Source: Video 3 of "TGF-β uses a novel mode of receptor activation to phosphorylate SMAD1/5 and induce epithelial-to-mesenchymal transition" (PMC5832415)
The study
The authors ask which cell-surface type I receptors TGF-β uses to signal to SMAD1/5 in cultured mouse, human and dog cells, and what this signalling does.

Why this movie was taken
It is one of three matching movies (medium alone, TGF-β alone, TGF-β plus inhibitor). MDCKII epithelial cells stably carry ACVR1-IPF, the receptor ACVR1 fused to a circularly permuted YFP and FKBP1A. It is designed to be dim when the receptor is inactive and brighter when it is activated. Grey levels show this fluorescence. Here 2 ng/ml TGF-β and 10 µM SB-431542, a blocker of the kinases of TGFBR1, ACVR1B and ACVR1C, are added together after 1 h; the printed label names this treatment. Single panel, confocal, one z-stack every 15 min for 60 min before and 150 min after addition (about 15 time points). The paper's stills are maximum projections; the movie probably is too. No scale bar or clock is visible in the two frames supplied.

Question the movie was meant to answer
Does the sensor's fluorescence change over time when TGF-β is added together with SB-431542, and if so, how much and where in the cells?

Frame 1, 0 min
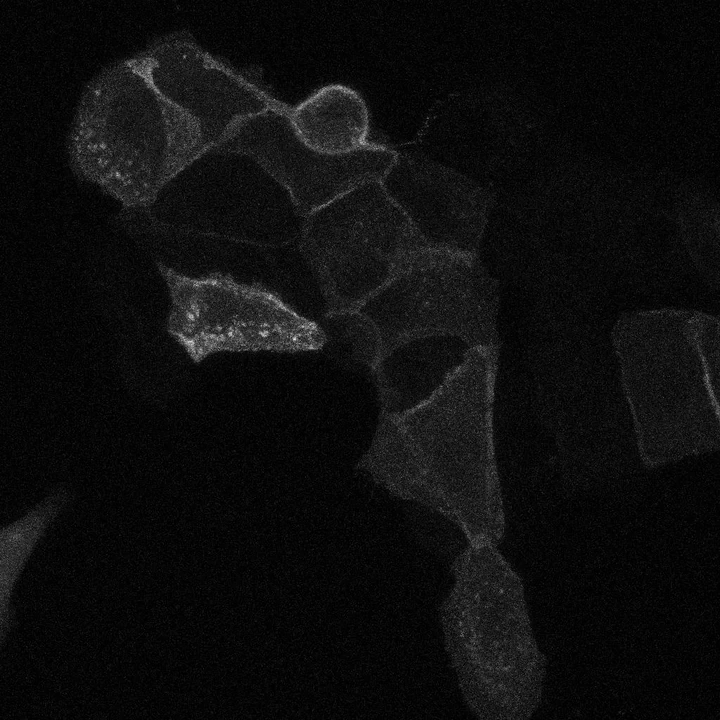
These MDCKII kidney epithelial cells carry a sensor that reports the state of ACVR1, a type I receptor better known for BMP signalling. In related receptors, FKBP1A binds the juxtamembrane GS domain and holds the kinase inactive; when the GS domain is phosphorylated, FKBP1A lets go. In ACVR1-IPF, that release should relax the attached circularly permuted YFP and brighten it. TGF-β normally binds TGFBR2, which phosphorylates TGFBR1. The experiment asks whether ACVR1 can still be activated when SB-431542 blocks TGFBR1's kinase, since the drug should spare both ACVR1 and TGFBR2. Brightening would suggest that TGFBR2 can activate ACVR1 without TGFBR1 activity; a flat signal would suggest that TGFBR1 must act first.

Neither ligand nor drug is present yet, and the cells form a loose, subconfluent island. Most show weak sensor signal, clearest along shared borders, as expected for a receptor at the plasma membrane. Two cells also hold bright intracellular puncta, probably receptor in endosomes or the secretory pathway. A rounded cell with a bright rim may be in mitosis or loosely attached. Brightness differs greatly between neighbours, probably mostly through expression level, so one frame cannot reveal activation; each cell must serve as its own baseline.

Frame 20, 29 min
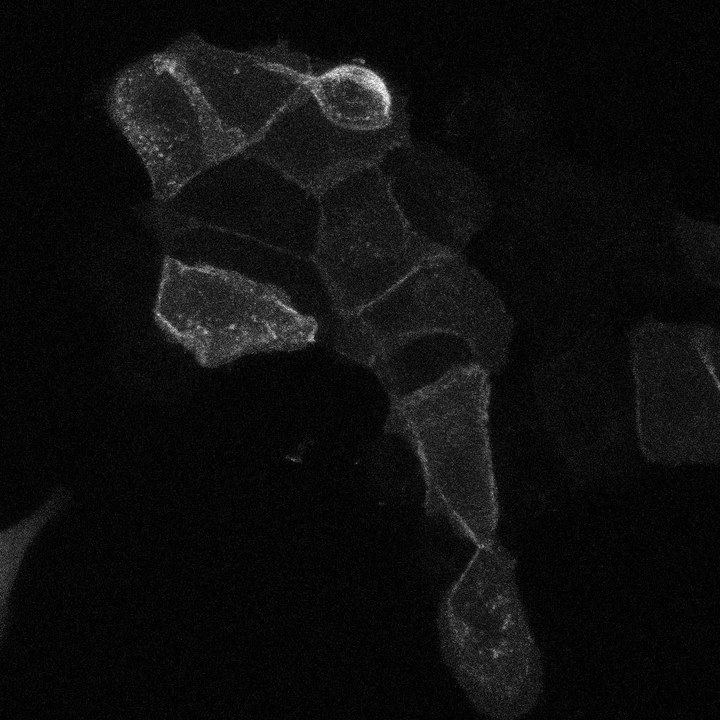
The island is still in its untreated baseline, yet its summed ACVR1-IPF signal has already drifted up by about 13%. The rise is uneven: the wedge-shaped cell brightens by about a fifth, while the brightest cell hardly changes. With no ligand added, cell shape, focal depth or continuing receptor synthesis probably causes it, so any slow rise after treatment must be judged against this drift. The cells are far from still: the punctate cell at the island's end draws its free edge inward, and the wedge-shaped cell near the tail narrows while keeping its slender contact with the last cell. Such crawling and junction remodelling are typical of subconfluent MDCK cells and probably reflect actomyosin tension and protrusion.

Sensor-bearing puncta rearrange in the brightest cell, where they stand out less as its margin sharpens, and become clearer in the tail cell, consistent with ongoing receptor trafficking, although a shift in focus could contribute.

The rounded cell stays attached, becomes more oval and brightens along its outward-facing rim, without a visible cleavage furrow. This probably reflects membrane folding or a steeper cell edge rather than ACVR1 activation. Local brightening after treatment must therefore exceed this shape-driven variation.

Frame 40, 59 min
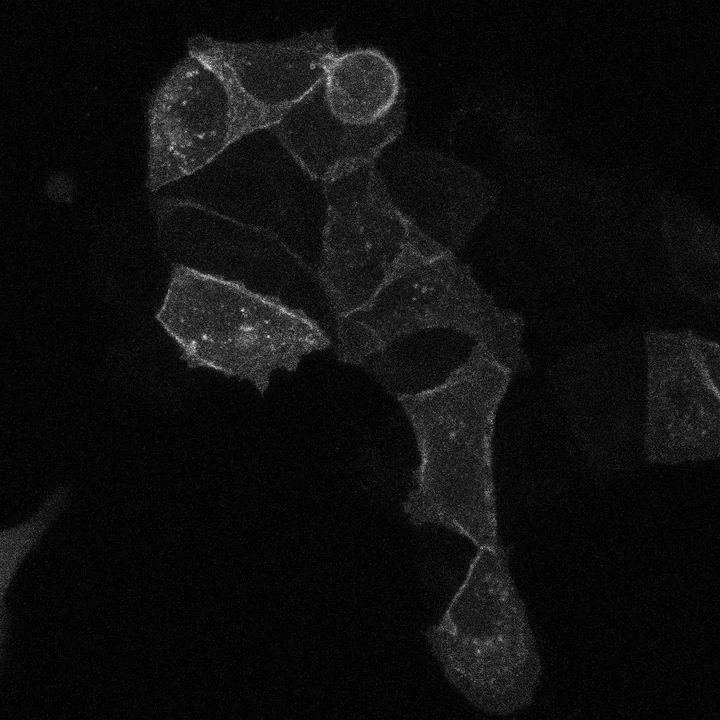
The island reaches the end of its untreated baseline with its summed ACVR1-IPF signal about 18% above the starting level. The drift has slowed, and the brightest cell does not share in it, but the wedge-shaped cell, the tail cell and the cell in the middle of the island are all clearly brighter than at the start. No treatment label appears, so TGF-β and SB-431542 have probably not yet been added; this sensor can creep upward without them.

The rounded cell swells into an almost perfect circle, and the bright crescent on its outer rim fades to an even ring. This reversal strengthens the view that membrane geometry, not receptor activation, caused the earlier brightening. High cortical tension, as in mitotic rounding, would fit the shape, but no furrow appears.

Several cells, including the brightest one, dimmer cells in the middle of the island and the wedge-shaped cell, now show more distinct puncta. The sensor is probably moving through endosomes, though a different focal depth could also reveal them. New puncta after treatment would therefore not by themselves indicate activation.

The brightest cell extends short, jagged protrusions from its free edge, while the wedge-shaped cell broadens again, so its earlier narrowing was part of reversible, ligand-independent motility.

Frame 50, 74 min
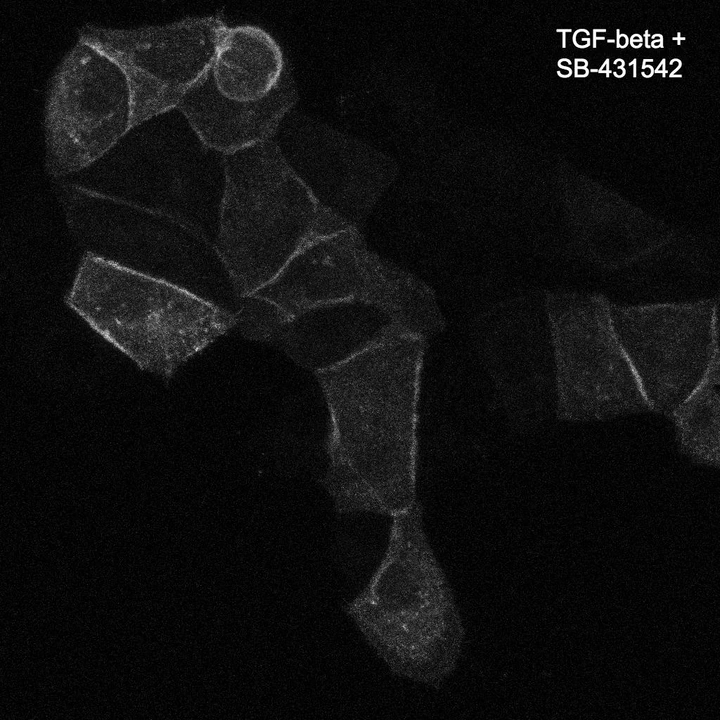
TGF-β and SB-431542 are now on the cells, and most cell bodies dim together in this first treated frame: the brightest, central, leading punctate and wedge-shaped cells each lose about 10–20%, and the island's summed ACVR1-IPF signal falls by about a tenth. Several borders get crisper or brighter at the same moment, including the one between the two dim cells and that of the leading cell with its inner neighbour. A common loss from bodies with sharper borders, just as the whole field jumps, is most easily explained by a changed focal depth rather than receptor inactivation. The TGF-β-alone movie also dips slightly at this time point, so the lack of an early rise does not yet say whether TGFBR1 kinase activity is needed.

Sensor puncta become fainter or fewer in several cells, clearly in the leading cell. This could be receptor trafficking, but the same focal change could hide them. The rounded cell's outer crescent returns without its neighbours brightening, again pointing to membrane geometry.

The brightest cell withdraws most of its jagged protrusions and straightens its free edge, keeping one pointed corner. Similar edge remodelling occurred before treatment, so it cannot be assigned to ligand or drug.

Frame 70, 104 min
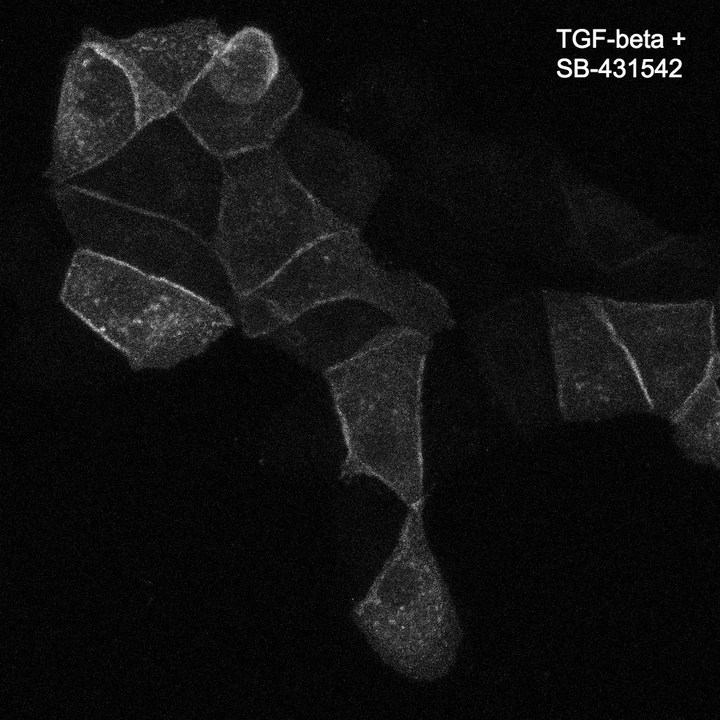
About three quarters of an hour into treatment, ACVR1-IPF has risen across the island. Every cell followed is brighter than in the first treated frame, the brightest cell by about an eighth and the leading, wedge-shaped and dim cells by more, and the neighbouring island brightens too. Much of this is recovery from the dip at addition: the summed signal is only about 4% above the end of baseline. The TGF-β-alone movie has gained only about 6% by this time, so neither block nor activation can be read from the delay yet. The clearest gain is at borders, where the contact between the two dim cells and that between the leading cell and its inner neighbour are now well above baseline.

Puncta fade in the brightest cell, then return, and also appear in the wedge-shaped cell, the cell beside the rounded one and the neighbouring island. Their return argues against lasting, drug-induced loss and suggests ongoing trafficking or changing focal depth.

The wedge-shaped cell progressively withdraws the thin flap beside its junction with the tail cell, leaving a spiky corner, while the tail cell's connection thins to a narrow neck. Actomyosin contraction and loss of substrate adhesion probably drive this. The rounded cell narrows to an oval and its inner rim softens, still without a furrow, so division remains unsupported.

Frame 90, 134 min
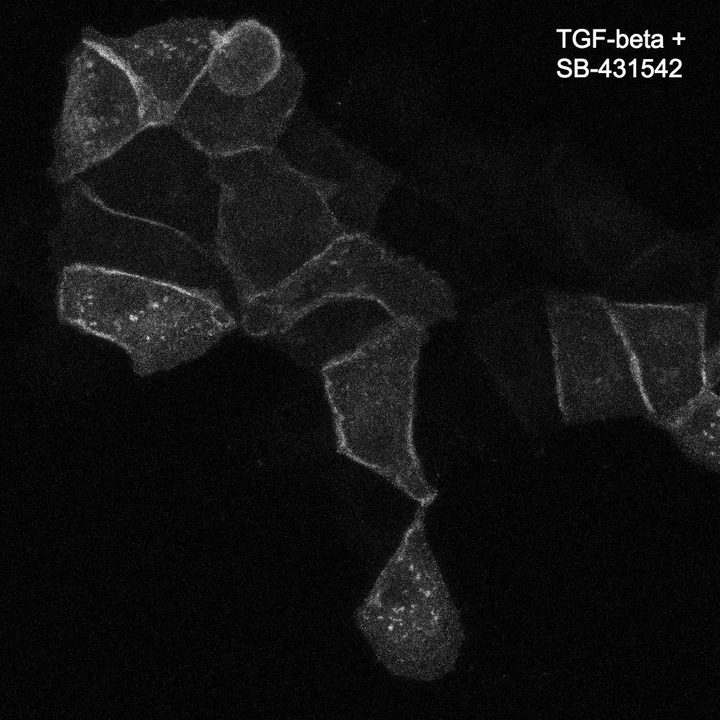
More than an hour into treatment, ACVR1-IPF nearly levels off: the cell bodies change little, and the island's summed signal stands about 6% above the end of baseline, against about 15% in the TGF-β-alone movie and 14% in the medium-alone movie. The cells thus show no response beyond what untreated cells do, which fits a block of ACVR1 activation but does not prove it, with one island in each condition. Some borders still strengthen, notably between the two dim cells and at the outer border of the neighbouring island. The middle cell's body darkens as the cell spreads by about a fifth, so its sensor is probably spread over more membrane rather than lost.

Puncta sharpen step by step in the brightest cell and the tail cell, while the brightest cell's body dims only slightly. That looks like sensor gathering in endosomes, or a shifted optical view. The wedge-shaped cell's puncta fade over the same interval, so neither a uniform focus shift nor a common response explains everything. Activation inside endosomes cannot be excluded, but similar puncta existed before treatment.

The wedge-shaped cell first absorbs its spiky corner, then stretches toward the tail cell, whose neck thins yet holds, suggesting an adhesion under tension. The rounded cell returns to a near-circle without dividing, so its shape is fluctuating rather than progressing through visible cytokinesis.

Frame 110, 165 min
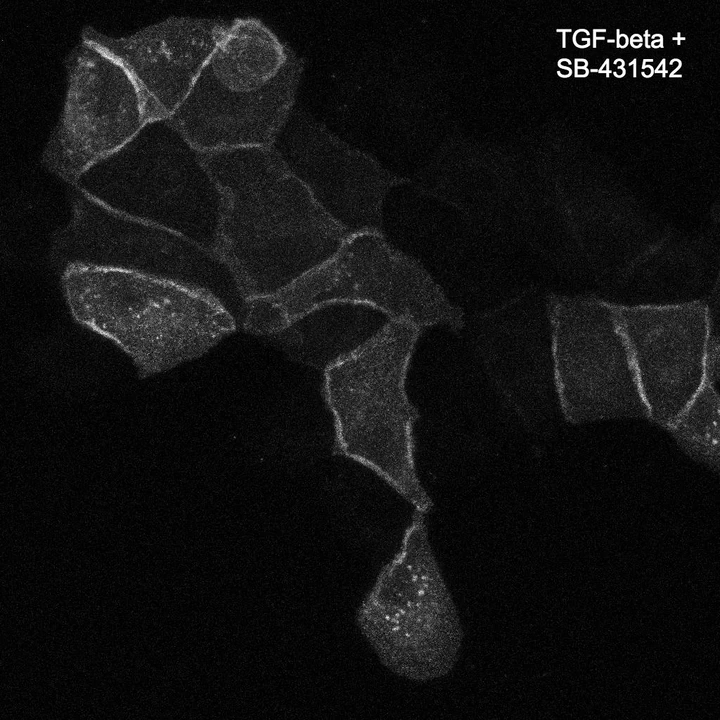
About 100 minutes into treatment, ACVR1-IPF resumes a slow rise: the island's summed signal is now about 11% above the end of baseline, against about 29% in the TGF-β-alone movie and 17% in the medium-alone movie. The gap from TGF-β alone fits the idea that blocking TGFBR1-type kinases prevents ACVR1 activation, while the remaining rise resembles ligand-independent drift. Borders sharpen and brighten between the two dim cells above the brightest cell and in the neighbouring island, and their cell bodies brighten modestly with them, by about a tenth to a fifth. Taller lateral membranes alone would mainly enrich the borders, so accumulating receptor or a small focus change may contribute; the sensor cannot separate these from weak activation.

The brightest cell's puncta shrink and fade while its body becomes more even, so their earlier sharpening was not steady endosomal build-up. The tail cell keeps its puncta, now drawn closer together, so trafficking or focal depth differs from cell to cell.

Motility continues: the brightest cell pulls in its blunt outer end, probably by actomyosin contraction, while the cell at the island's upper corner spreads a thin, lamella-like sheet. The tail cell's neck bends but holds. The rounded cell turns more angular, with no furrow.

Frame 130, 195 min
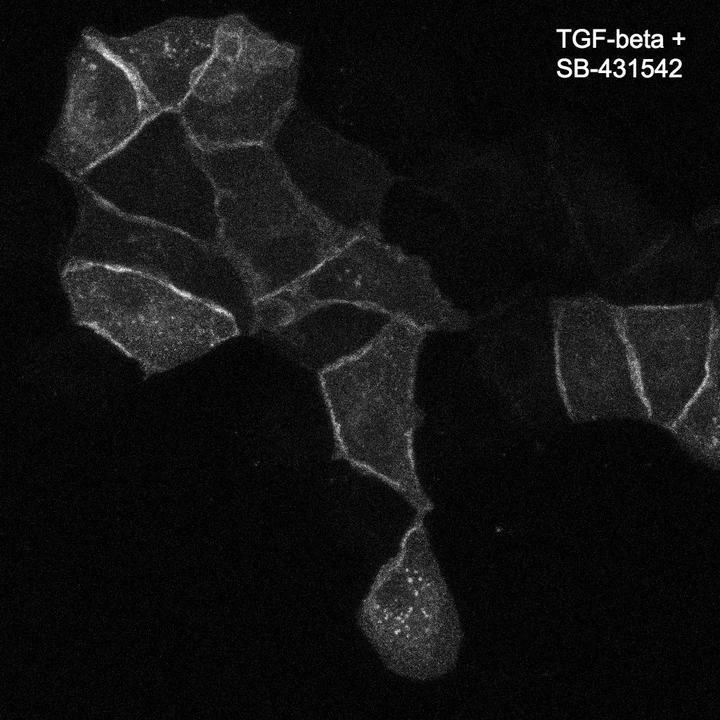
More than two hours into treatment, the slow rise in ACVR1-IPF continues, to about 18% above the end of baseline, close to the medium-alone movie (about 20%) and well below TGF-β alone (about 40%). Most cell bodies gain several per cent, although the brightest cell's does not. The brightest cell's border with its dim neighbour brightens in stretches, and others follow: those of the leading and wedge-shaped cells, the central cell's contacts and the neighbouring island's outer border. The border on the outer side of the central cell instead spreads into a diffuse band, probably because the membranes tilt or overlap, so local geometry still shapes the signal.

The rounded cell changes most: its rim first becomes irregular, then the circle breaks up into a smaller round body, a small ring beside the neighbour's border and a broader, dim sheet reaching the island's corner. Falling cortical tension with partial respreading, blebbing, or an unusual division could each do this. No furrow or pair of matched daughters is seen, so completed division remains unsupported.

The brightest cell's larger puncta give way to fine grains, while the tail cell's become smaller and more numerous, suggesting continued cell-specific trafficking. Nearby, a curved junction pulls straight, probably under actomyosin tension.

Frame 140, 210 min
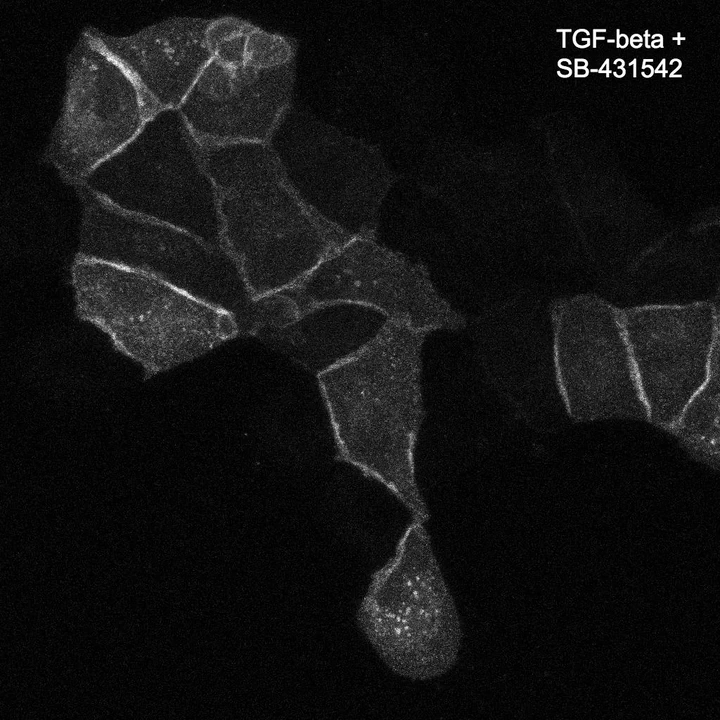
By the end of the recording, 150 minutes after addition, the island's ACVR1-IPF signal is about 20% above the end of baseline, a slow rise shared by nearly all cells and borders. The medium-alone movie gains about 22% over the same period and TGF-β alone about 43%, so TGF-β adds little here when SB-431542 is present. That fits a need for TGFBR1 kinase activity to activate ACVR1, although the drug also blocks ACVR1B and ACVR1C and each condition shows essentially one island. In bovine chondrocytes, a related inhibitor of the same three kinases also stops TGF-β from phosphorylating SMAD1/5 (PMC5452635).

The formerly rounded cell now forms a cluster of rounded, sharply rimmed lobes, two of them meeting at a short line. Blebbing, perhaps of a dying cell, is plausible; a late division with a new interface between daughters is possible, but no furrow was seen. A rounded cell in the medium-alone movie breaks into similar lobes at the same late stage, so ligand or drug is not required.

The brightest cell draws its outer end further inward and regains a few puncta, while the small compartment at its inner corner, outlined on and off for more than an hour, closes again into a round loop, probably a membrane fold or bleb. The central cell smooths its kinked border, and the tail cell's neck shortens to a pointed contact that still holds.

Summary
ACVR1-IPF reports whether FKBP1A still holds the receptor inactive: phosphorylation of the GS domain should release FKBP1A and brighten the sensor. During baseline (0–59 min), MDCKII cells carried it at shared borders and in puncta while free edges advanced and retracted, and the island's summed signal already drifted up by about 18%. TGF-β plus SB-431542 was on the cells by 74 min, when most cell bodies dimmed together by 10–20% as the field jumped, probably a focus effect. No abrupt rise followed. The signal recovered by 104 min, almost levelled off to 134 min and then crept up, ending about 20% above the end of baseline.

This slow rise was shared by cell bodies and borders in both islands, and was strongest at some borders. Puncta dwindled in the brightest cell but multiplied in the tail cell, whose neck thinned yet held. The rounded cell became lobed by 210 min without a visible furrow. The simplest reading is that ACVR1 needs TGFBR1-type kinase activity, since TGF-β with the drug raised the signal no more than medium alone did; this movie by itself cannot establish it.

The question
Yes, fluorescence changes, but slowly and modestly. Measured from 59 to 210 min, the island's summed, background-subtracted signal rises about 20%, against about 22% in the medium-alone movie and 43% in the TGF-β-alone movie. The answer depends on the reference: from 89 min, after the disturbance of addition, the gains are about 21%, 11% and 40%, so a small drug-resistant response remains possible. The rise is in most cell bodies (the tail cell's total gains about 30%, the brightest cell's mean about 12%) and at borders, where the contact between the two dim cells more than doubles and that between the leading cell and its inner neighbour nearly doubles. Because the island brightened by 18% before any ligand, receptor synthesis, changing cell shape or focal drift probably accounts for much of it. With one island per condition, more fields are needed.

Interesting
1. Some borders brighten much more than cell bodies, from 104 min onward and in both islands. The brightest tenth of the island gains about 20% from 59 min, against about 10% with medium alone and 36% with TGF-β alone. Junctions may be maturing and lateral membranes growing taller, SB-431542 may encourage this by blocking autocrine signalling, or some ACVR1 activation may persist. Confidence: high for the change, low for its cause. Test: add SB-431542 alone, ratio the sensor to an inert membrane marker, and use a GS-domain-mutant sensor.

2. Tail-cell puncta are already increasing before treatment (0–59 min), then become brighter and more numerous to 210 min, while the cell itself contracts; cells beside the rounded cell and in the neighbouring island also gain puncta. Late puncta appear in the medium-alone movie too, so receptors are probably collecting in late or recycling endosomes without needing activation. Confidence: high for the increase, low for the compartment. Test: image Rab7, Rab11 and LAMP1 with surface-labelled receptor, with and without drug.

3. The rounded cell stays round for over 2.5 h, then becomes lobed; a rounded cell in the medium-alone movie does nearly the same at 195–210 min, so the treatment is unlikely to be the cause. That is probably long for normal MDCK mitosis, suggesting mitotic delay from imaging or sensor expression, a dying cell or extrusion. Confidence: low. Test: follow it longer with histone and caspase-3 reporters, with and without repeated illumination.

